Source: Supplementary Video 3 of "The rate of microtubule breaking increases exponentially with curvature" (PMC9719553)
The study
The authors film purified, paclitaxel-stabilised microtubules propelled by kinesin-1 motors stuck to a glass surface, measure the local curvature of the filaments, and ask when and where they break. There are no cells and no severing enzymes in the assay.

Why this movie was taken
It is the recording of experiment 3, one of four repeats under the same conditions (1 mM ATP, about 500 kinesins per µm², casein-coated glass, 24 °C). Microtubules are made from rhodamine-labelled tubulin and appear orange on a dark background; the full-length Drosophila kinesin is unlabelled and not visible. Single panel, epifluorescence, 100x oil objective, field of view 133.12 x 133.12 µm. Images were acquired every 2 s (200 ms exposure) for 30 min; playback is 50 times real time. The file has 181 frames, fewer than that acquisition would give, so the interval between movie frames is uncertain. No clock or scale bar is printed.

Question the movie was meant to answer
How do the microtubules move, bend and change in shape, length or number over time, and if any break, under what circumstances?

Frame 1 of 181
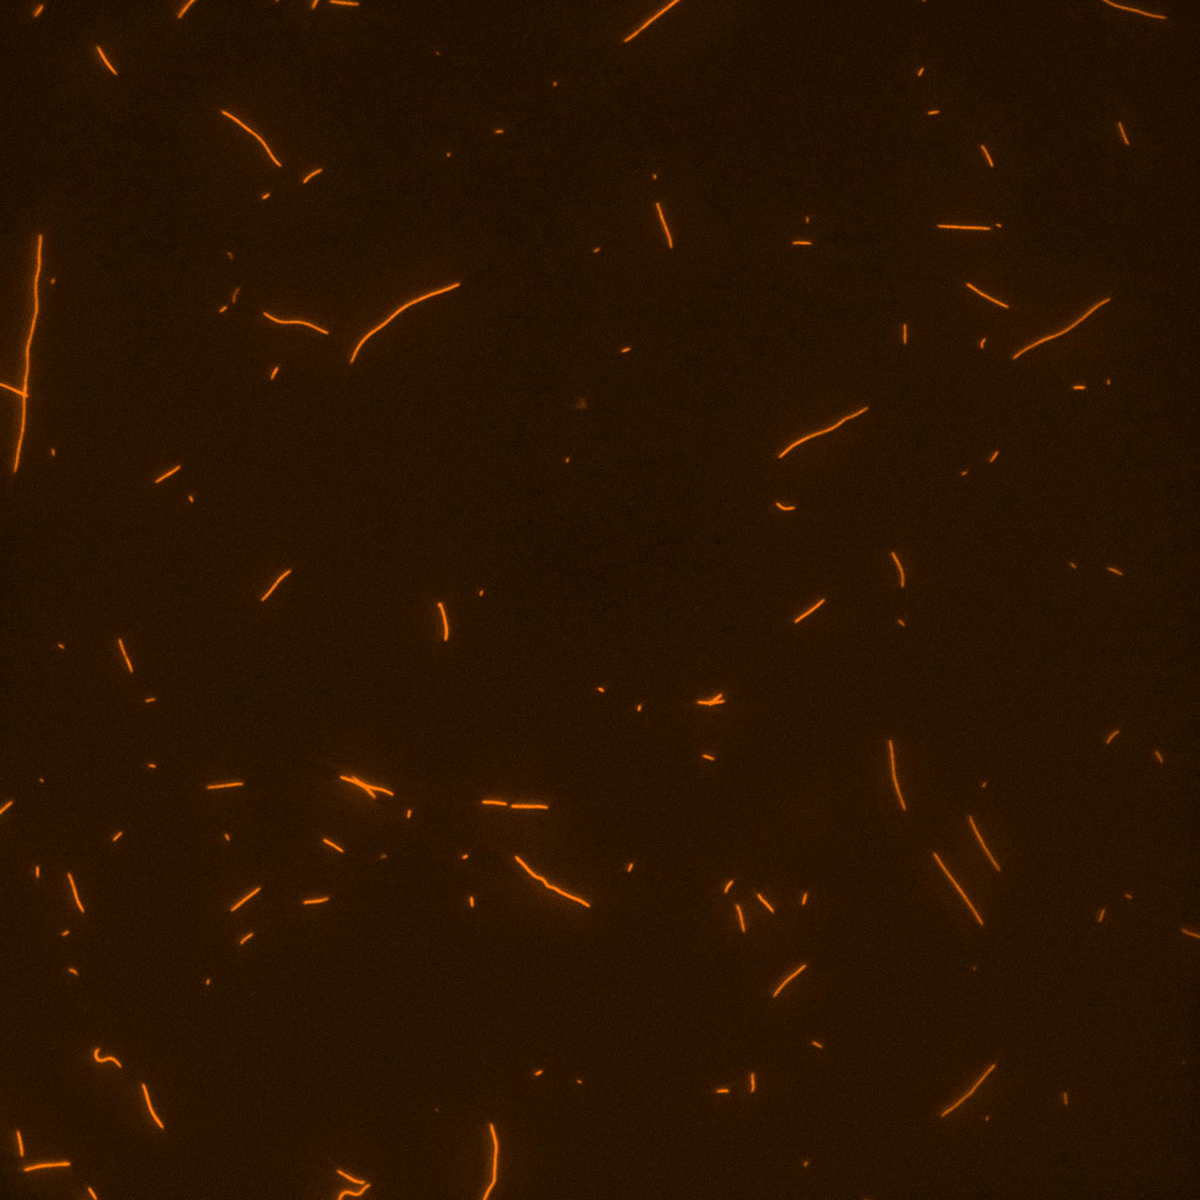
Purified microtubules, built from rhodamine-tubulin and stabilised with paclitaxel, lie on glass carpeted with unlabelled kinesin-1. Each motor is held by the surface, hydrolyses ATP and steps toward the filament's plus end, so the microtubule is driven the other way, minus end leading. In other gliding assays at saturating ATP the speed is usually somewhat under 1 µm/s. At about 500 kinesins per µm², many motors should pull on each filament at once. Paclitaxel largely suppresses growth and shrinkage, so any later change in length should come mainly from breakage, end loss or end-to-end joining. The experiment asks whether motor-driven bending is enough to break the lattice.

The population is already very uneven, from specks of about 1 µm or less to one filament of roughly 26 µm. Most are straight or gently curved, as expected for such stiff polymers, but one short filament is hooked to a radius near 1 µm and a longer one has a wavy kink midway. Thermal motion would rarely bend microtubules this sharply, so motors pushing against a stuck or slowed segment are a probable cause, though lattice defects could contribute. Some filaments cross, and two lie end to end across a small gap, possibly a recent break or just chance. A single frame cannot show motion or breakage.

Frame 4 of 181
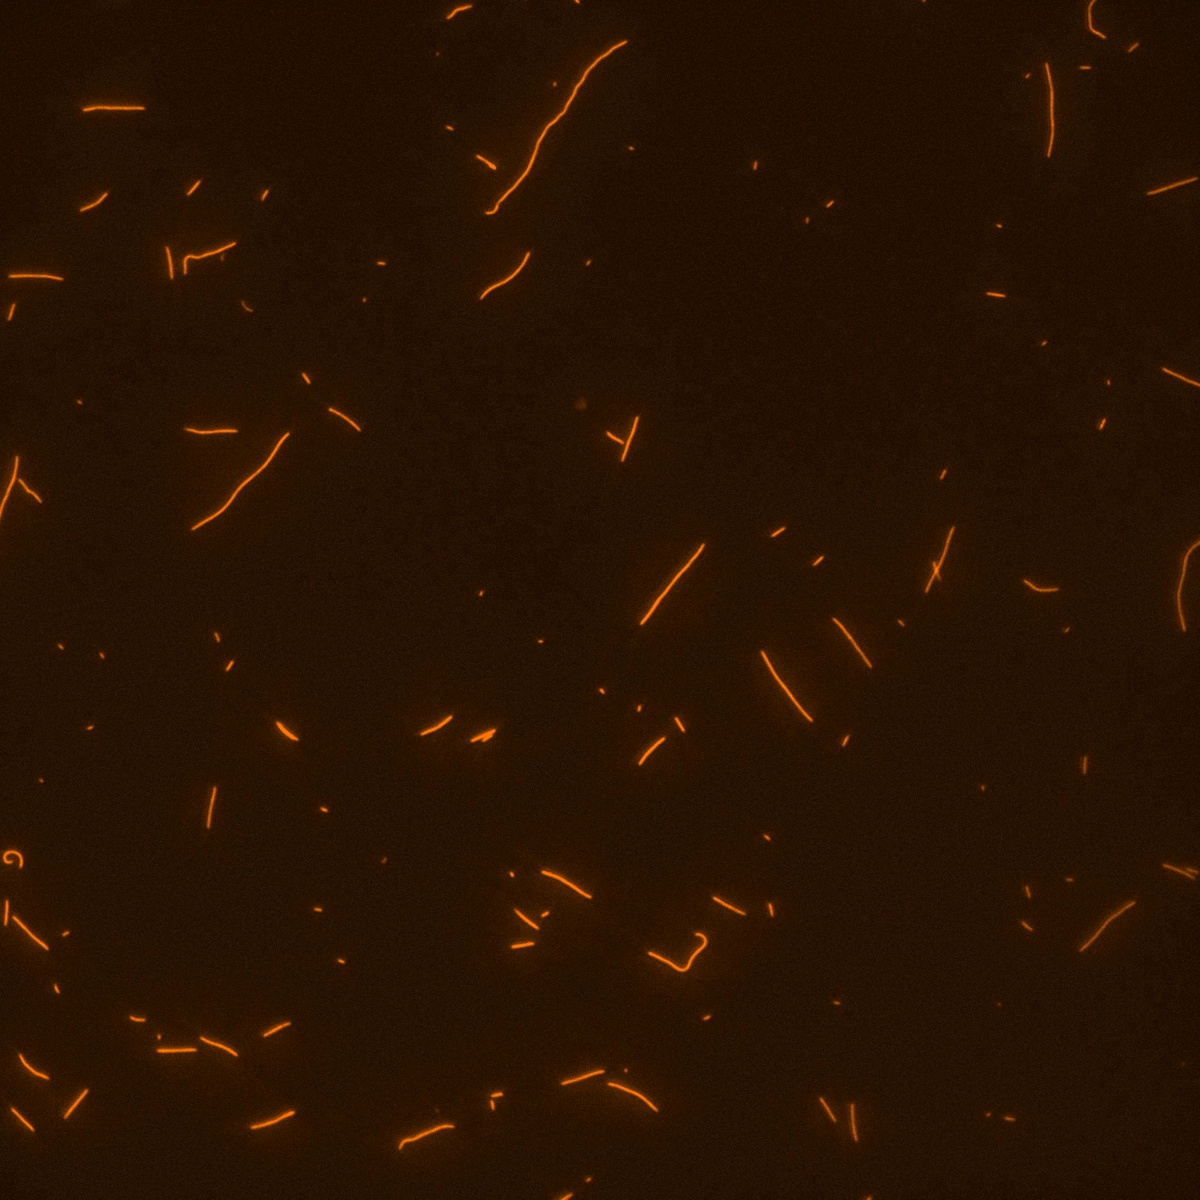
Surface-held kinesins are driving most microtubules along their own axes, each in the direction set by its polarity. One straight filament of about 11 µm advances a steady 8 µm or so per movie frame; if 181 frames span the full 30 min, that is roughly 0.8 µm/s, typical of kinesin-1 at saturating ATP. A few specks stay put, probably stuck to the glass or held by inactive motors.

The filament with the wavy kink glides freely at first, then its leading tip curls into a hook while the motors behind keep pushing, so the body ripples into short waves. One frame later the motors have driven the tip back out on a new heading. The filament is now a sharp V whose trailing end still lies in the old hook. Its contour stays near 10 µm, so the lattice bends without visibly breaking. A defective motor or a surface obstacle probably caught the tip briefly.

The end-to-end pair separates in opposite directions, so its pieces have opposite polarity and were probably a chance meeting, not a fresh break. Filaments entering and leaving the field make counts unreliable.

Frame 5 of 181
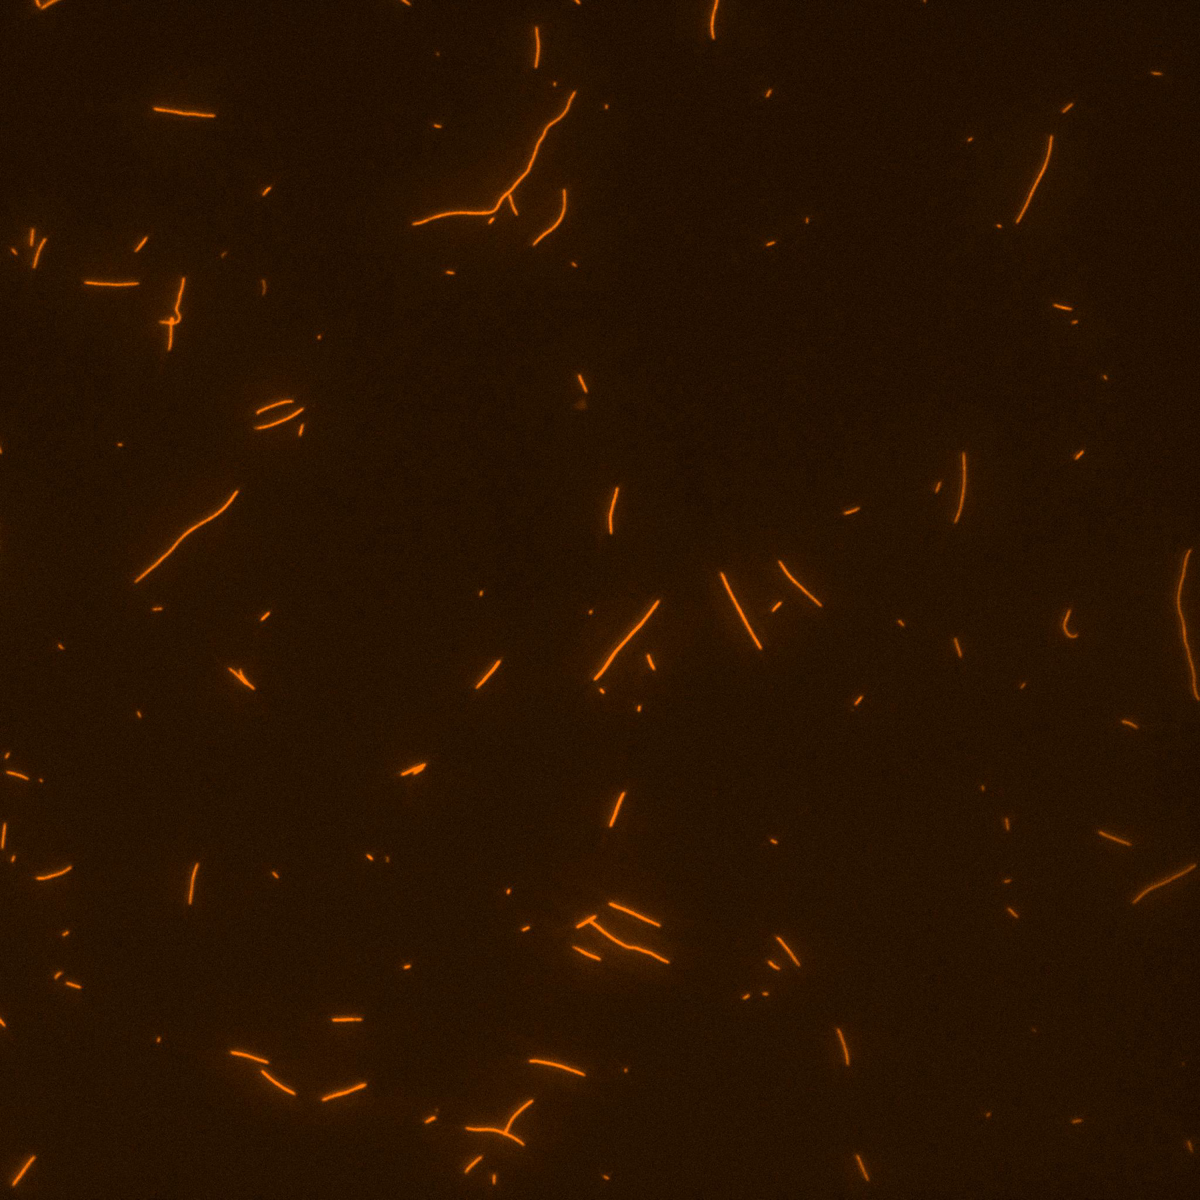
Bending is proving reversible here: the kinesins straighten the V-shaped filament simply by driving it onward. It glides out along the arm opposite the hook, its tail passing round the old V, and is now only gently kinked. Its contour is still near 10 µm and its advance, about 7-8 µm, matches its neighbours, so whatever turned its tip held it only briefly.

The longest microtubule shows how such bends can arise. Its free minus-end tip swings into a new direction, probably by thermal motion before the next motor catches it or by meeting another filament, and the motors behind pull the rest round the same corner. Its length stays near 26 µm. Another hooked filament also bends afresh where it crosses a short one.

None of these three visibly breaks, despite sharp curvature. Several filaments cross and keep moving, so contact alone is not stopping them.

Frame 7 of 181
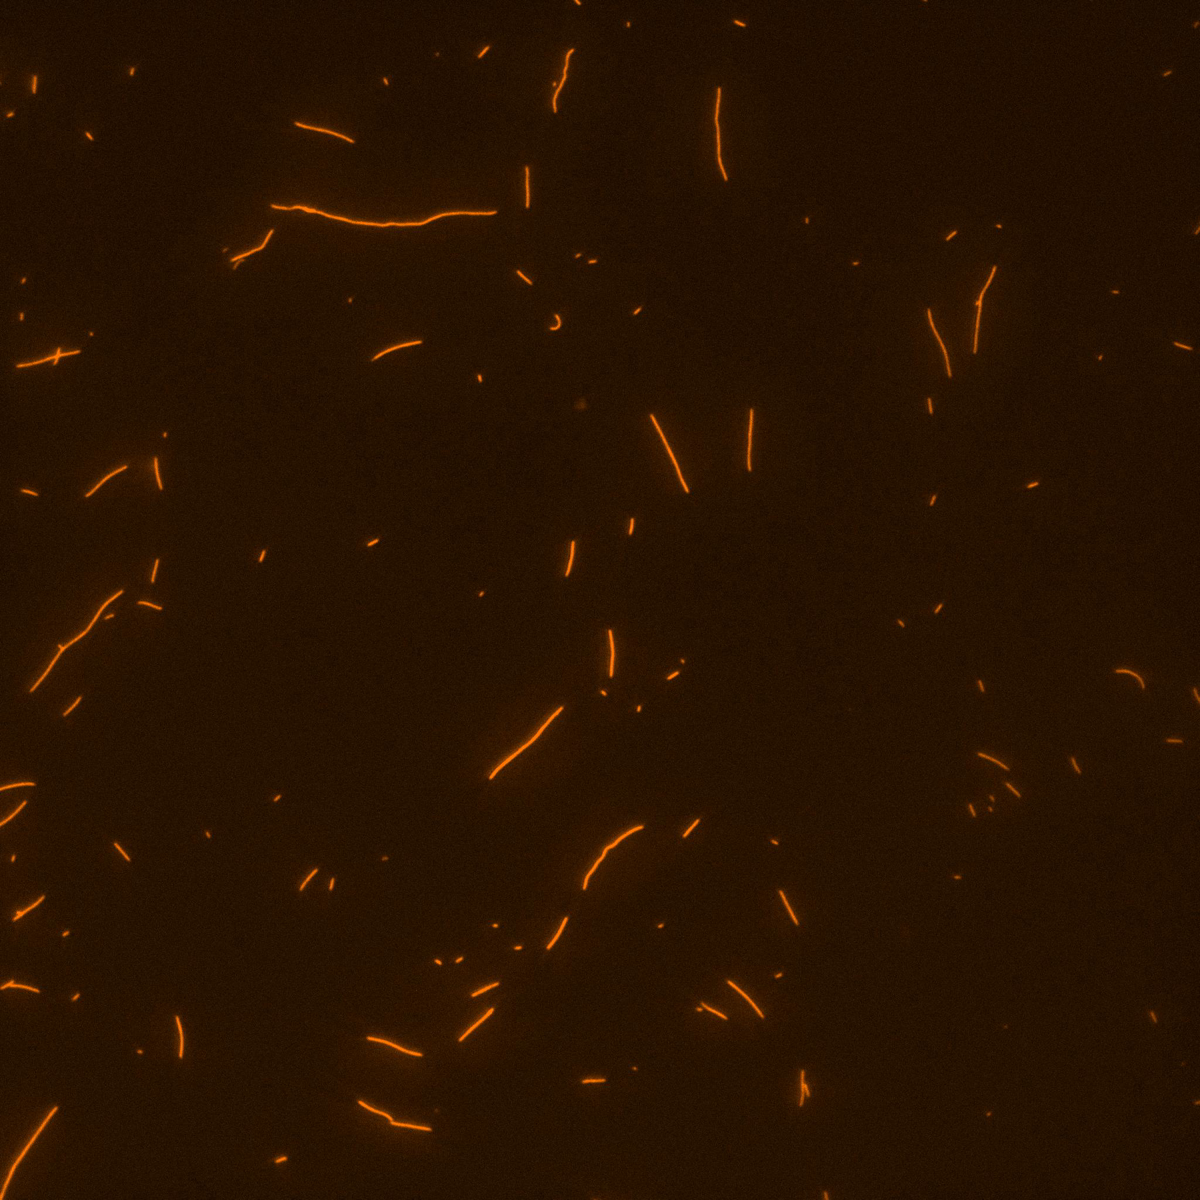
The motors are carrying the longest microtubule through a bend fixed on the surface, rather than dragging a bent rod. Its corner stays in the same spot while each stretch of lattice flexes there and straightens on leaving, until the tail reaches the corner. It advances about 8 µm per movie frame and stays near 25-26 µm, so the bending is still reversible and each segment is loaded only briefly.

A gently kinked filament of about 10 µm turns much more sharply. Its leading tip met a short microtubule crossing its path, then swung into a V-shaped turn along roughly that filament's heading, so the collision probably deflected it. It has since straightened, its contour still near 10 µm. The short piece just behind it is not a fragment: it came from the other side, gliding past in the opposite direction.

Elsewhere a short filament curls into a hook of radius about 0.7 µm, perhaps around a stuck motor. I see no clear break.

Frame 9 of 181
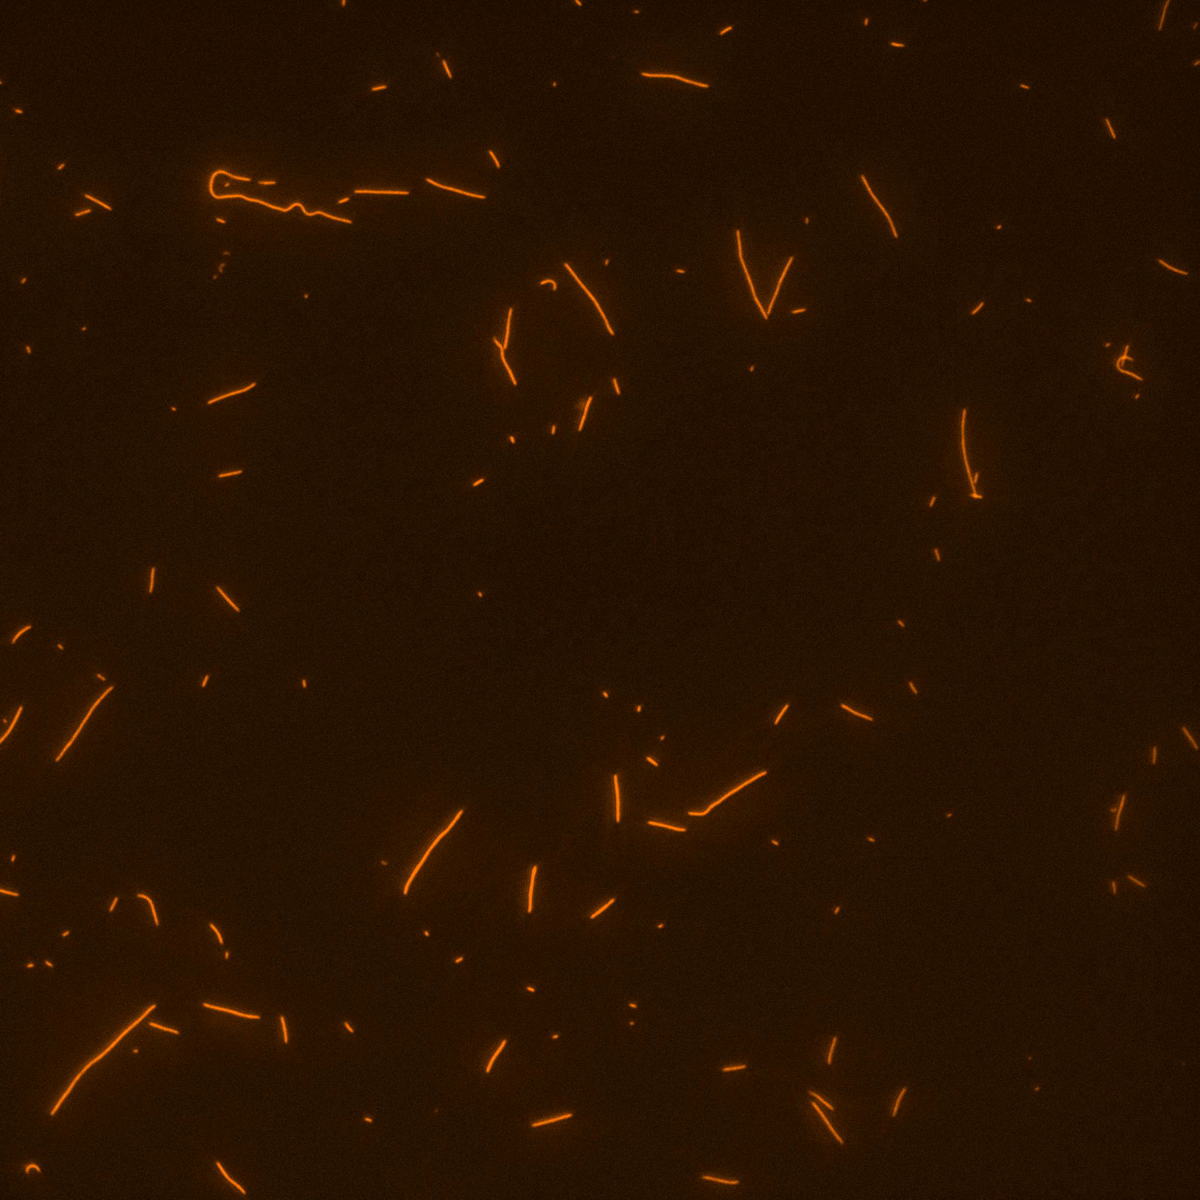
The longest microtubule has gone from following a bend to making a hairpin, and it has very probably lost its tip there. Its minus-end tip first curls into a tight hook just after a 6 µm filament crosses its path. The kinesins then drive the leading part round a U-turn of about 1.3 µm radius, while the lattice further back buckles into a small wave near that crossing. The tail still advances about 8 µm per movie frame, so the motors keep feeding length into the bend.

The parent shortens from about 25.3 to 22.5 µm within one frame. A fragment of about 1.7 µm lies in line just beyond the new tip, and a speck now sits in the middle of the hairpin, beside where the hook had been and where nothing was visible before. Together they account for most of the missing length. A tip pinned to the glass and snapped off by the motors behind it would give this pattern, though the break itself falls between frames.

A new sharp V elsewhere is two oppositely moving microtubules meeting at their ends, not one bent lattice. The short curled filament moves yet stays curled, which weakens my idea that it wraps a stuck motor; a lasting lattice distortion is possible.

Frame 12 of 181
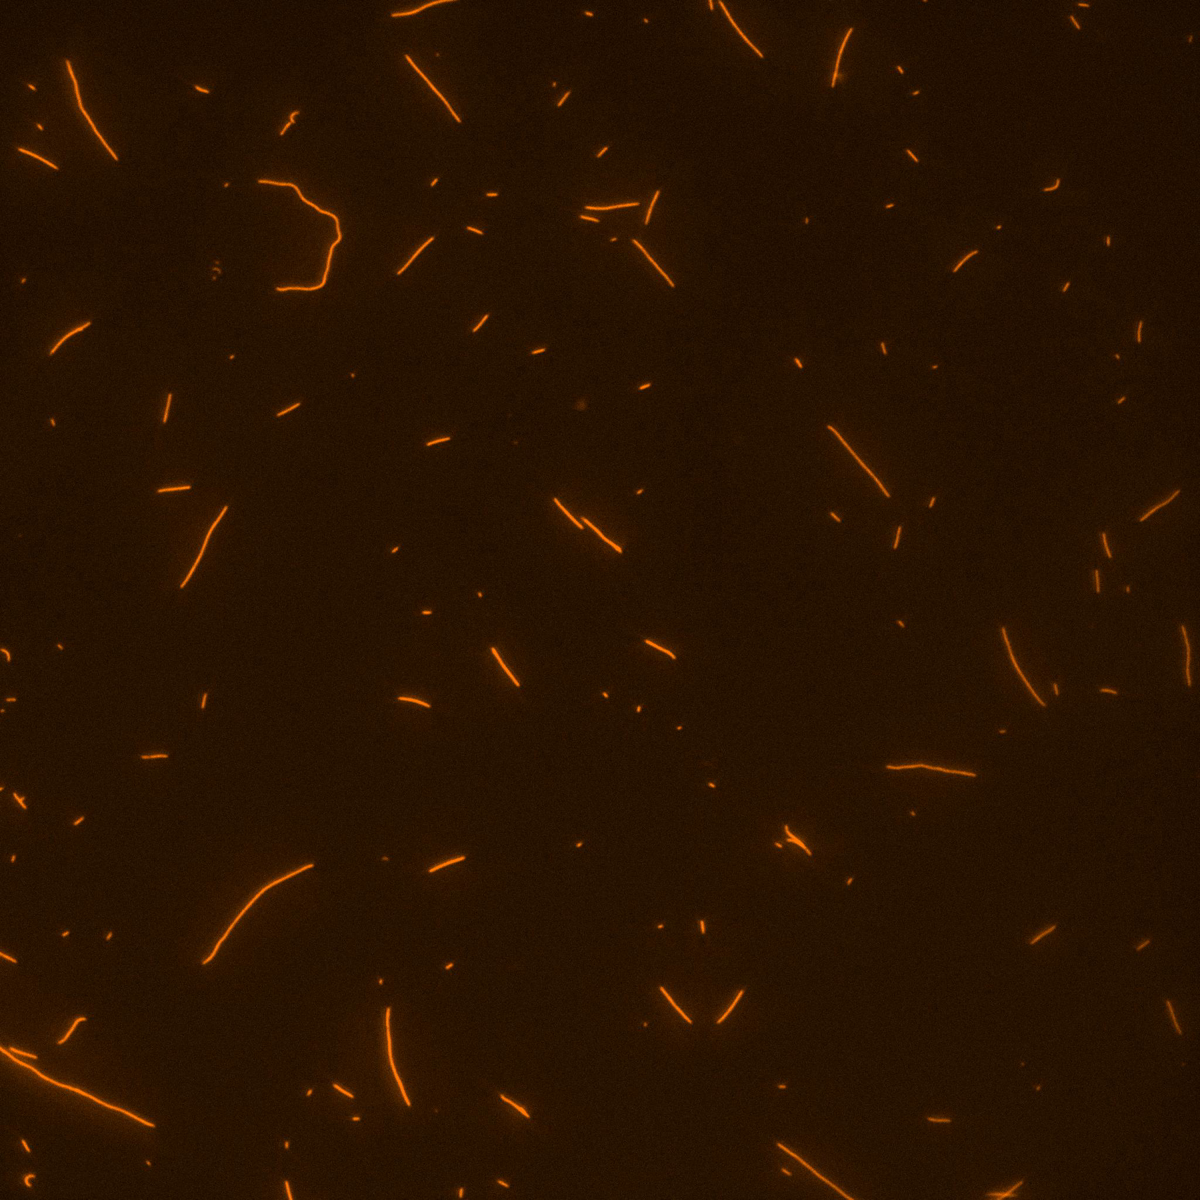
The longest microtubule comes through its hairpin without losing more length, so a turn of about 1.3 µm radius does not by itself sever it. The kinesins pull its whole length, tail included, round the fixed bend, and the lattice straightens on leaving. Its minus-end tip has meanwhile turned twice more, and the rest follows those corners. Its contour holds at 22.7-22.8 µm.

The speck inside the hairpin stays put after the filament has gone. It is therefore probably a piece of the old tip left stuck to the glass, which strengthens the case that a pinned tip broke off. I cannot follow the small mobile fragment reliably.

A microtubule of about 16 µm also survives collisions, keeping its length and its 8 µm per movie frame while a 6 µm filament crosses it. A shorter filament strikes it and is deflected along its tail, then leaves with its own trailing end hooked. It looks briefly like a broken-off tail, but it came from elsewhere.

A different short curl stays in place while its opening changes direction, probably circling or pivoting about an attachment.

